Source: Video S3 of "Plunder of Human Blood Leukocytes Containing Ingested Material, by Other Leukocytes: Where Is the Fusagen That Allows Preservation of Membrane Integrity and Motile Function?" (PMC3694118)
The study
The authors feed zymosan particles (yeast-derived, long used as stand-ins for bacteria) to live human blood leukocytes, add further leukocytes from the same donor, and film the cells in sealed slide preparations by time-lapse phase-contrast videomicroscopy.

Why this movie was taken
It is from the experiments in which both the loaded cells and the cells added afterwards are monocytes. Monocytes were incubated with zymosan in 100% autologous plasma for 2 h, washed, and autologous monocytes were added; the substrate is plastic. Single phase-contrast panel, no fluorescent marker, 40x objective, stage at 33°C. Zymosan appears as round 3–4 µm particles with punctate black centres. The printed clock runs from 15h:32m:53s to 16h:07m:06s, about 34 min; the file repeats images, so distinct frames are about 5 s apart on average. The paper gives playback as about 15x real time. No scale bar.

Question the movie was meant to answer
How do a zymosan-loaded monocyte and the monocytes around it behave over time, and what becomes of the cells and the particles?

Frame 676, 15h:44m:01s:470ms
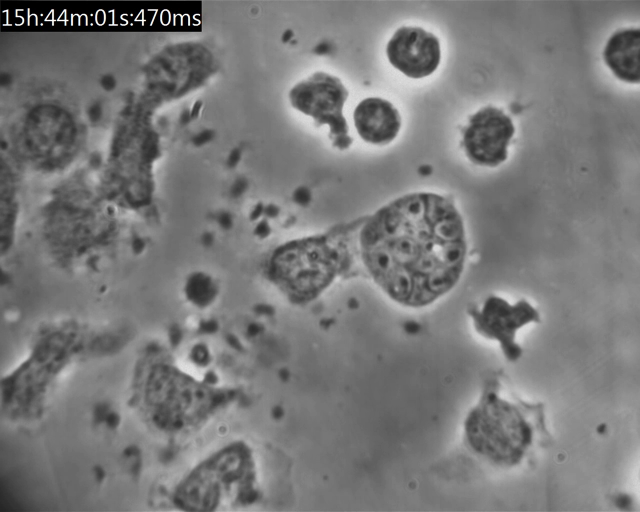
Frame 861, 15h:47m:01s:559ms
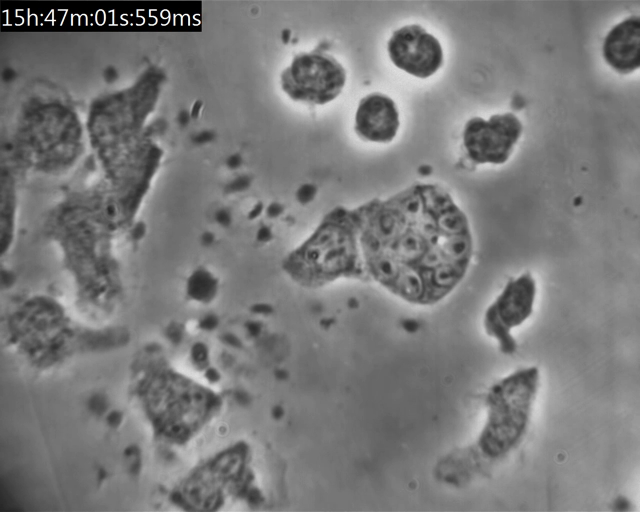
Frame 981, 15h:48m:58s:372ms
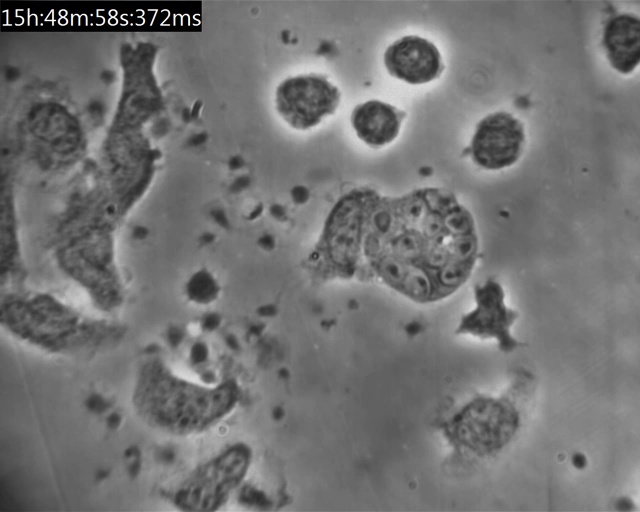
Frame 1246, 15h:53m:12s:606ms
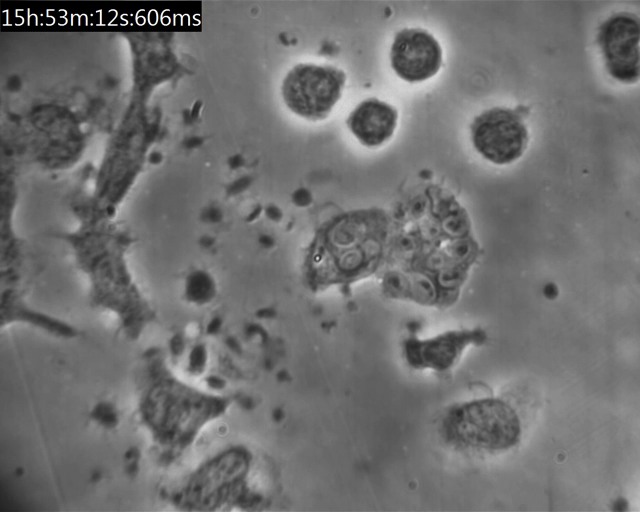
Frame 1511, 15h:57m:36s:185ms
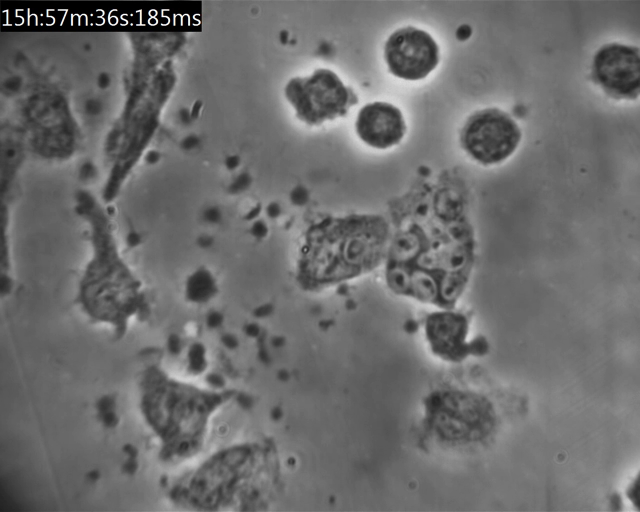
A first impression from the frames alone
Two particles change owner because the cell border moves around them. Seen: the neighbour is pressed against the loaded cell at 15h:48m:58s. From about 15h:49m:22s a new pale line forms on the far side of two stationary compartments, and the old seam fades. The compartments are carried inward only from about 15h:51m:40s. By 15h:53m:12s the neighbour contains rounded compartments it lacked before, while the donor stays intact and keeps most of its cargo. Inference: a stationary particle with borders on both sides fits a cargo-bearing piece of a living donor being cut off and taken in, rather than expulsion into the cleft followed by re-phagocytosis. Overlapping lamellae or a brief cytoplasmic opening remain possible.

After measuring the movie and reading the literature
Cell border re-forms behind particles before they move
In one filmed transfer, as a human monocyte took two yeast-like particles from a living neighbour, a new border line appeared on the far side of the particles while they were nearly still, and they were drawn in about two and a half minutes later; whether a piece of the neighbour was cut off and swallowed was not tested.

The mechanism is untested: this is one phase-contrast event without membrane labels. What is seen is an order of steps.

A human monocyte packed with zymosan is embraced by a neighbour, and two of its particles end up in the neighbour while both cells remain intact. The first reader claimed that the particles hardly move at first and that the border changes side around them. For this event the pixels bear that out.

I aligned frames on debris and tracked each compartment. Between frames 981 and 1129 the two that change owner drift 6-8 pixels, about as little as compartments that stay behind. In that interval the pale seam on the acceptor side falls from about 31 grey levels at frame 997 to zero by 1093, while a line on the donor side rises from about 6 to over 20. The new line rises at about 15h:49m:15s and overlaps the old seam for about half a minute. Inward travel of 20-35 pixels starts about two and a half minutes later. Focus was steady, and the change of owner lasts.

Several things weaken this. The seam had been fading before the new line rose, and was measurable beside only one of the two compartments. A simpler brightness measure showed no more rise than beside a donor control. The line sits at the edge of my search window, and I ran no null lines. Part of the sharp change at frame 1005 was general.

A dark acceptor tongue already arches over the particles before the switch, and a dark rim later wraps them. This looks like a cup closing round a loaded lobe of the neighbour; I give that about 55%. Brief fusion with re-partition, or overlapping lamellae, are not excluded. Release into the cleft is unlikely here.

Of four transfers examined, two fit (this one and the first in S4, where the constriction was judged by eye), one is untracked, and one in S5 looks different, with particles in a bright crescent first. More than one route may exist.

The source paper reports this event and its tongue in Fig. 3, and sketches cell merger and phagosome movement in Fig. 6, but not the order of steps. Transfer of phagosomes with donor membrane between living phagocytes is established by later work, as is pinching of small pieces. What is left as new is the timing in a single event. Two-colour membrane labels would settle it.

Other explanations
1. Transient cell fusion, then a new dividing wall (the paper's Fig. 6 idea). For: the bright seam does vanish, and a new line behind still particles is also what re-partition of a shared cytoplasm would give. Against: no visible interval without a border, and a dark rim persists on the acceptor side; contrast is no membrane test. About 0.2.
2. Overlapping lamellae: the acceptor tongue already lies over or under the donor lobe, and the line is its edge. For: tongue seen from frame 885; upper compartment has no bright seam beside it even before the switch. Against: uptake must still follow, so this changes timing more than outcome. About 0.17.
3. Expulsion into the cleft and re-phagocytosis. For: S5 shows particles in a bright crescent before uptake. Against, in S3: no bright gap opens round either particle. About 0.06.
4. Focus, drift or compression artefact. For: part of the change at frame 1005 is general. Against: steady sharpness and registration and lasting change of owner. About 0.02.

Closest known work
Nearest: PMC3694118 (opened; source): same event, stills and caption; lacks the order of steps and draws the phagosome moving through a shared cell.
PMC6746390 (opened, passages; 2019, 'shuttling'): live neutrophils pass conidia, zymosan or beta-glucan beads to macrophages, with donor membrane label round the spore, so whole-phagosome transfer from a living donor is known. Differs: neutrophil to macrophage, tethered focal contact; no border-before-motion order in the passages read.
PMC4786427 (opened, passages; 2016): bacteria and beads pass between macrophages in association with donor membrane transfer (trogocytosis-related), both cells viable; 5-min frames, no border kinetics in the passages read.
PMC1976318 (opened, passages; 2007): Cryptococcus passes directly between macrophages, attributed to membrane fusion, in about 7 min.
PMC9302974 (opened, passages; 2022): Dragotcytosis, read as exocytosis then phagocytosis, needing live yeast.
PMC13253326 (opened, passages; 2026): macrophages stretch and pinch small cytosol-filled vesicles from living cells; similar geometry, submicrometre pieces rather than loaded phagosomes.
Left as new: only the order and timing of the visible steps in one monocyte-to-monocyte transfer.

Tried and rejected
Brightness boxes left and right of the lower compartment: the left side fell clearly, the right rose no more than beside a donor control; ridge profiles along the two lines were then used. Because the second measure was chosen after the first, and null lines were not run, the rise of the new line rests on one measure plus the images. Automatic waist position in S4: unstable, not used. Focus change near frame 1000: not supported by sharpness, although part of the change at frame 1005 is general. S5 as a repeat: rejected. S1 not opened because the victim dies there according to the paper. A search for zymosan transfer between leukocytes returned the source as the only directly relevant paper.

